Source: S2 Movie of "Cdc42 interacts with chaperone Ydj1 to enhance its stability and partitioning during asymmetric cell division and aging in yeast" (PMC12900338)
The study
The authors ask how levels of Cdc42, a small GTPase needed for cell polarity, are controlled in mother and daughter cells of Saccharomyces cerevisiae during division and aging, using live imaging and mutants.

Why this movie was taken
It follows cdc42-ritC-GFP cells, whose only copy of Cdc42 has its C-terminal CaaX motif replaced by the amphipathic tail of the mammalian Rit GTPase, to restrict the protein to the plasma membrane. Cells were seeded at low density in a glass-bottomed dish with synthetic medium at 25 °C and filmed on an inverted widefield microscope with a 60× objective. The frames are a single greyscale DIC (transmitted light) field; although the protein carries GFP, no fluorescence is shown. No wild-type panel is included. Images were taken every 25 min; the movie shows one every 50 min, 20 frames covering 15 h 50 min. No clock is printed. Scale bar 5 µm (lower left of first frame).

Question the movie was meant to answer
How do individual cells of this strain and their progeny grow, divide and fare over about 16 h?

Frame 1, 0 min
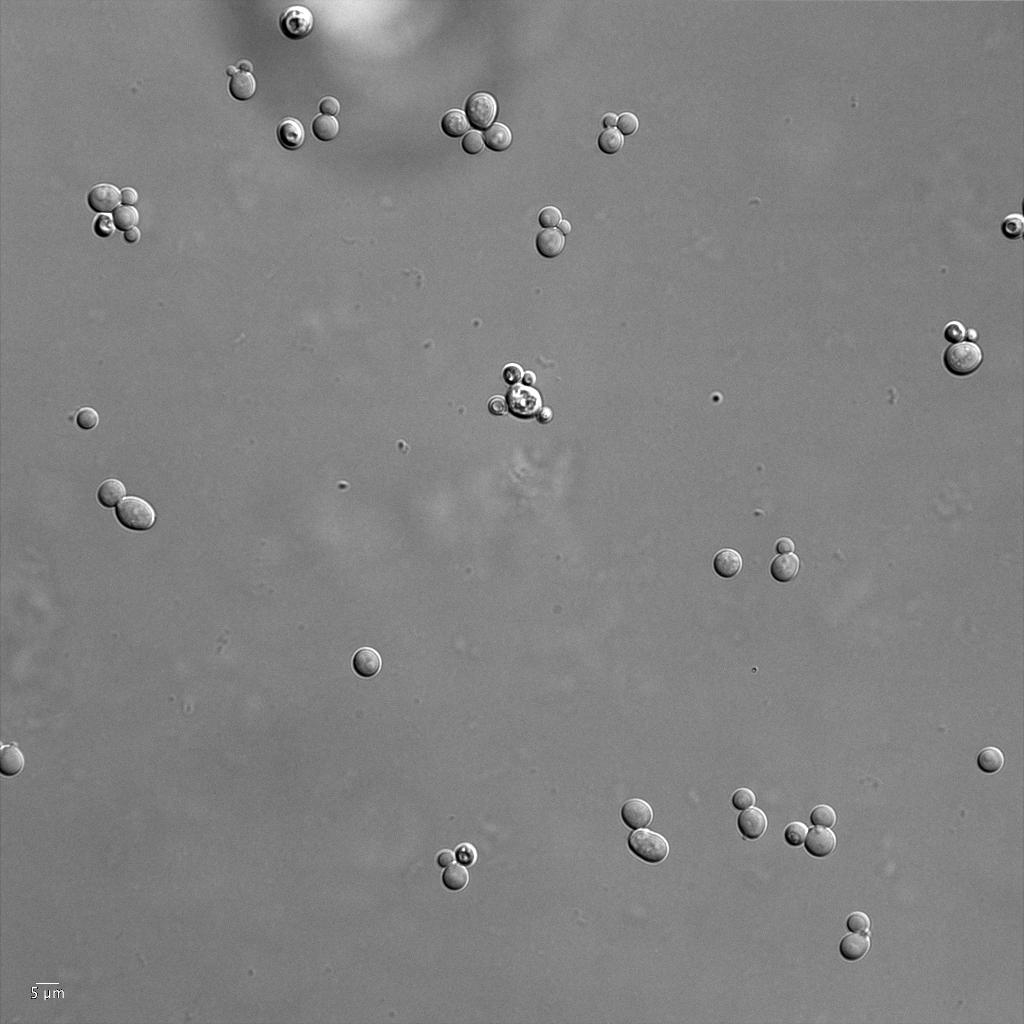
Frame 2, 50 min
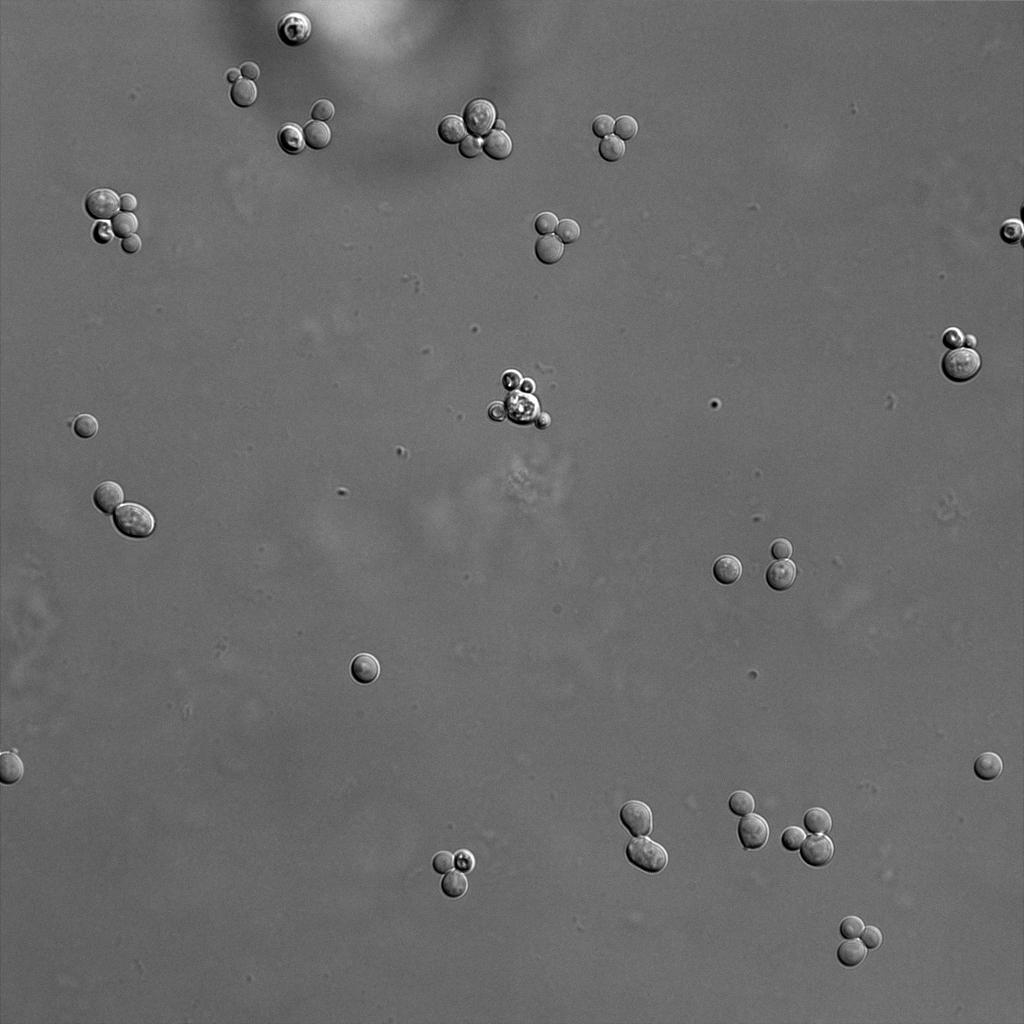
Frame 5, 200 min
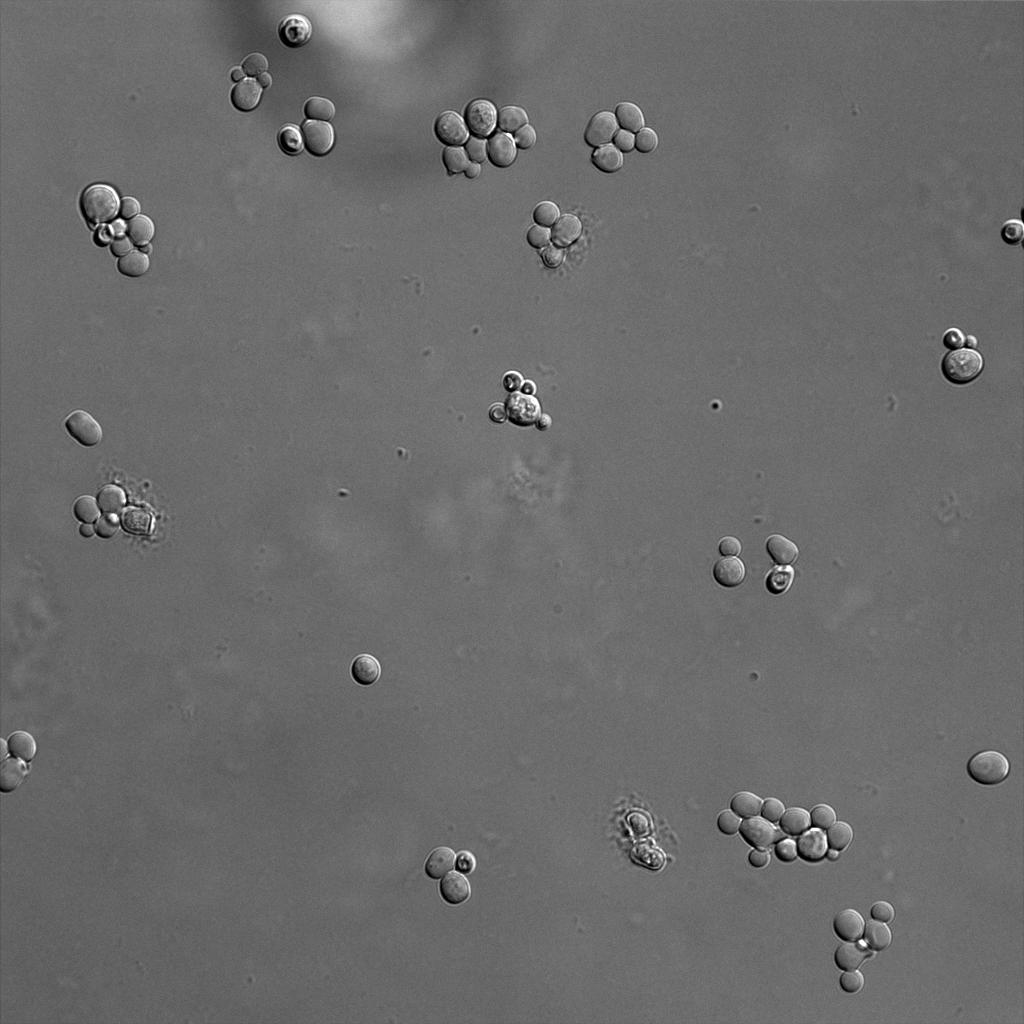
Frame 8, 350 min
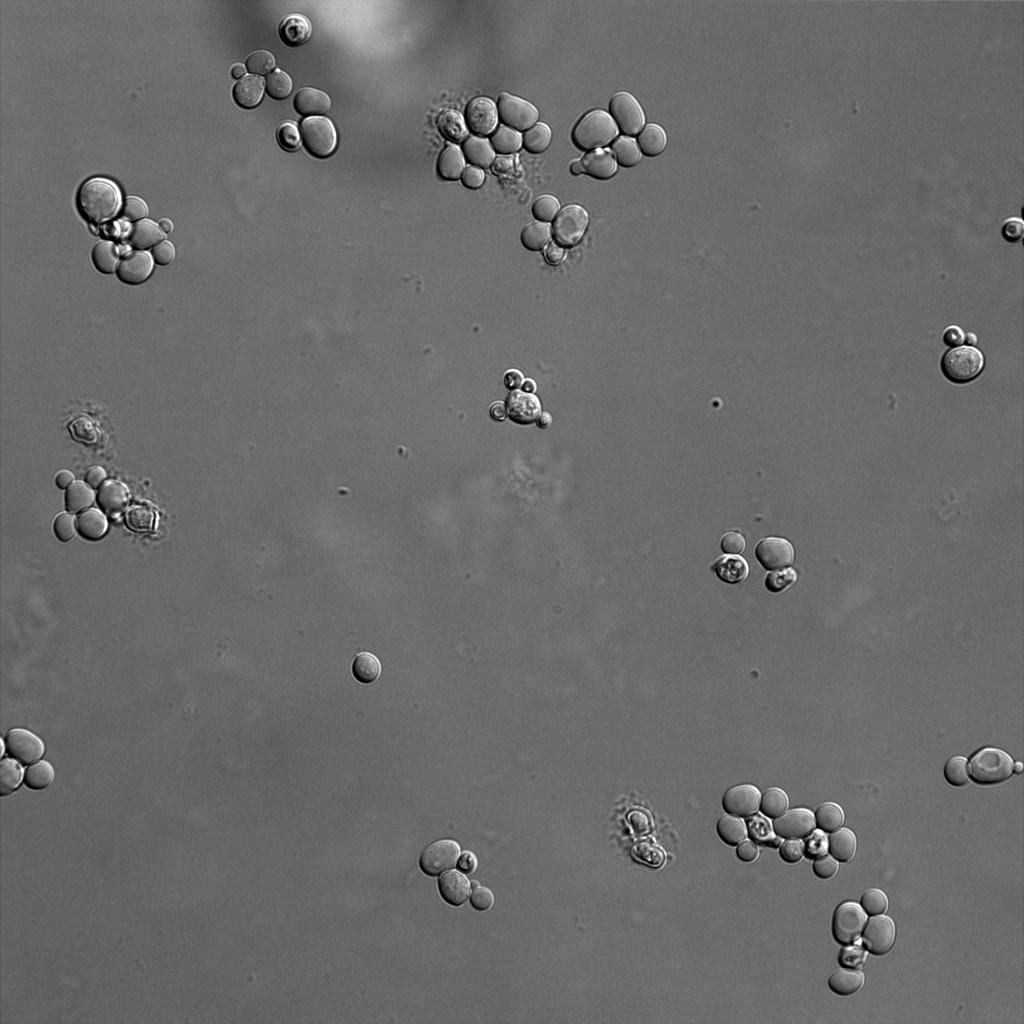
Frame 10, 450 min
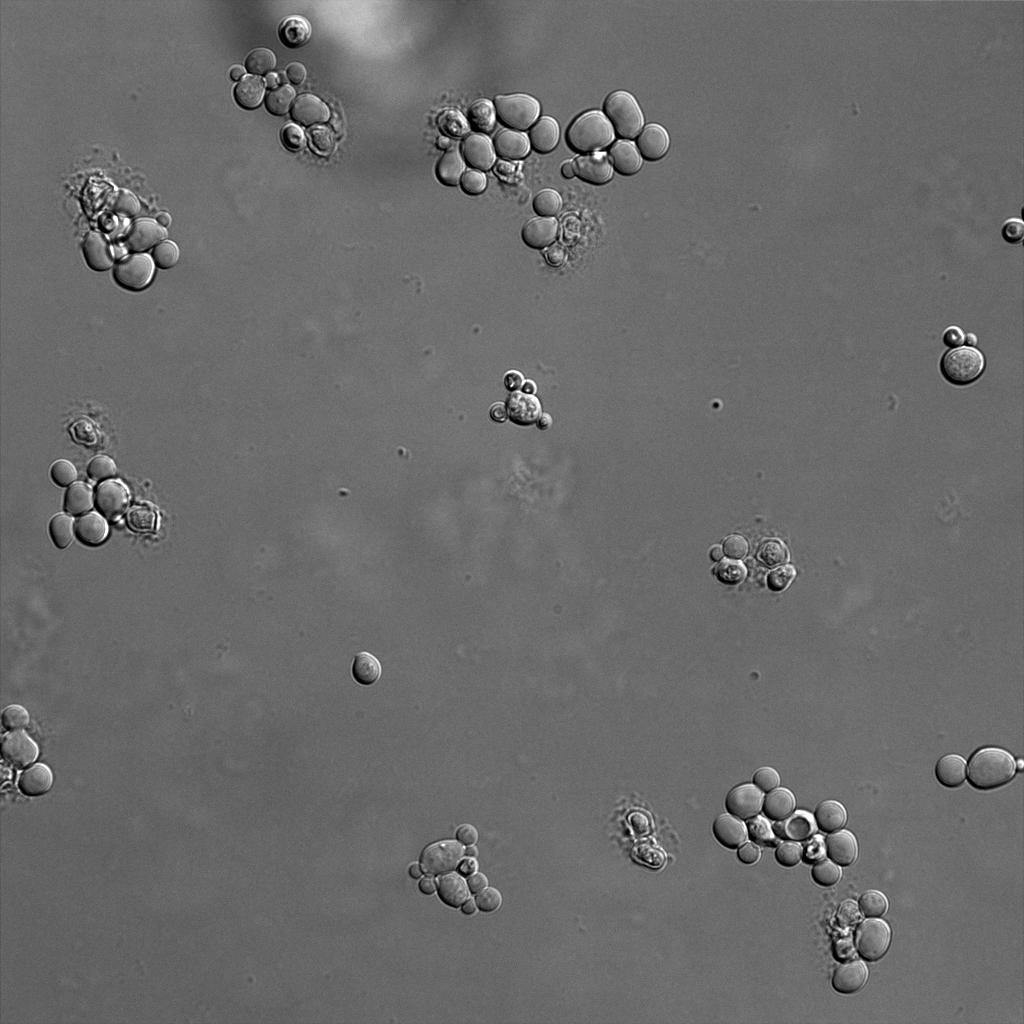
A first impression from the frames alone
Two apparently arrested cells restart growth after about 8-10 h. The right-hand cell carries two non-growing bodies and makes no new bud through 550 min. It shows a new bud at 600 min and that bud is more than half its diameter by 650; more smooth bodies follow. The isolated single barely changes for about 350 min, points at 450, becomes lobed by 750 and has a round bud by 900. Lasting inactivity is therefore not commitment to death here. The two cells are far apart and resume during the period when many other cells lyse. Possible causes are slow build-up of active Cdc42 past a threshold, recovery from a checkpoint, or nutrients released by lysing cells. The coincidence rests on two cells, so the shared timing may be chance.

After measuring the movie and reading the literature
Two stalled yeast cells bud hours late
In a yeast strain with an altered polarity protein, one cell that kept swelling and one cell that had not been growing each went hours without a new bud and then budded, while more of the stalled cells followed in the same field burst or never budded again.

The late buds are real, but the two cells tell different stories, and most stalled cells followed here did not recover. No wild-type dish, Cdc42-activity marker or cell-cycle marker exists for this field, so every cause below is inferred.

The right-hand cell carries two small refractile bodies and makes no new bud for over eight hours. Its top is drawn out by 550 min, a large bud is visible at 600, and two to three daughters by 800. It was not inactive: its outline rose in every frame, 30% by 550 min, and a second fit gives 37 to 44 px, with one misfitted frame, while a dead-looking cell stayed at 34-36 px. Budding had stopped; growth had not. The mother lyses at 850 min, about 300 min after restarting, though its daughters carry on.

The isolated single is different. Its size does not change for 350 min. A corner appears at 350-400 min, earlier than reported, grows feebly for about 300 min through a vacuolated episode at 600, then accelerates; a round bud is present by 900. This resembles late exit from a non-growing state, followed by poor polarisation. It is the only cell seen to go from no growth to growth.

I followed by hand 11 cells with about 250 min or more without a new bud. Four later budded: these two, a starting single with two buds at 300 min, and a daughter with two at 800. Seven did not: six lysed and one was still swollen at the end. The list is not exhaustive, so this is no rate. Onsets at 300, 350-400, 500-550 and 800 min argue against a shared trigger. Nutrients from lysing neighbours are disfavoured: lysis starts by 100-150 min and texture around the right cell is flat across its restart. Around the single, texture does rise near its first bump, so the idea is not excluded.

The simplest account for the right cell is the one the strain invites: with Cdc42 held at the plasma membrane, finding a pole is unreliable, and a growing cell may succeed late or burst. The source reports large round mothers that stopped budding and attributes them to failed polarity. The same allele is known for simultaneous buds, and another polarity mutant shows delayed and repeated attempts before budding. What is left as new is small: the source passages and figures read do not say that some stalled cells bud again. A long pause in budding should not, by itself, be scored as the end of life in this strain.

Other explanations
Percentages overlap between rivals.

Slow build-up of active Cdc42 past a threshold: about 25% right cell, about 10% single (it polarises without having grown). A mechanism within explanation 1; untestable in DIC. Against a simple size threshold: cells budded late at about 34 px (third cell), 36 px ((990,786)) and 44 px (right cell), while other larger-looking cells never budded.

Recovery from checkpoint or damage: about 25%. Fits attached refractile bodies; no nuclear marker.

Nutrients or signals from lysing cells: about 5%. Lysis begins at 100-150 min (opening sheet), long before; the right cell grows from the start. Textured area (cells plus debris) 70-300 px from it is flat at 4.5-4.8% from 250 to 800 min. Against my reading: around the single it climbs from 3.2 to 7.3%, with its largest single rise (4.89 to 5.47) at 400-450 min, close to its first bump. The proxy is crude and cannot see diffusible material, so this is disfavoured, not excluded.

Shared trigger rather than chance timing: about 5%; onsets are 300, 350-400, 500-550 and 800 min.

Drift, focus or a neighbour settling: under 5%.

Late lag unrelated to ritC, also present in wild type: about 40% single, about 15% right cell; not testable here.

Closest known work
Nearest: PMC12900338 (source, opened): same movie; reports large round cells that stop budding and one that keeps growing. Left as new: only that a minority of stalled cells (4 of 11 followed) bud later.
PMC4383620 (opened): original budding-yeast cdc42-ritC; slow growth, 45 double-bud events in 250 cells, aberrant projections, random sites. Same allele and multi-bud phenotype; no long pause then restart in passages read.
PMC13434654 (opened): bem1-lip cdc24-lip cells show delayed, absent or repeated polarity attempts before budding, with delay allowing correction. Same kind of event, other mutant, with markers; so late success after polarity failure is already known in kind.
PMC5798409 (opened): 7-day-old quiescent wild-type cells bud in under 2 h or 2-6 h. Comparable to the single; other state, shorter times.
PMC11437197 (opened): fission yeast 1-3 ritC repeats; weaker polarity, round cells; no restart in passages read.
Kang et al. 2018 (PMID 30091649) is cited in the review reply; not returned by my search, not read.

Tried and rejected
Shared restart at 8-10 h: rejected; onsets differ and the right cell never stopped growing. Lysate trigger: disfavoured, not excluded. Drift or focus as the source of growth: rejected with the flat dead cell. Size threshold: not supported as a simple rule. Limits of measurement: the watershed did not split the right mother from its bodies; the circle fit misfits it in frame 5 and under-covers oval cells such as (990,786) in frames 4-6; automatic area failed in crowded colonies, so fates and bud times there are by eye. The 11-cell list is selected by hand, so 4 of 11 is not a rate. 25-min frames are not released. S2 Fig colony not matched.

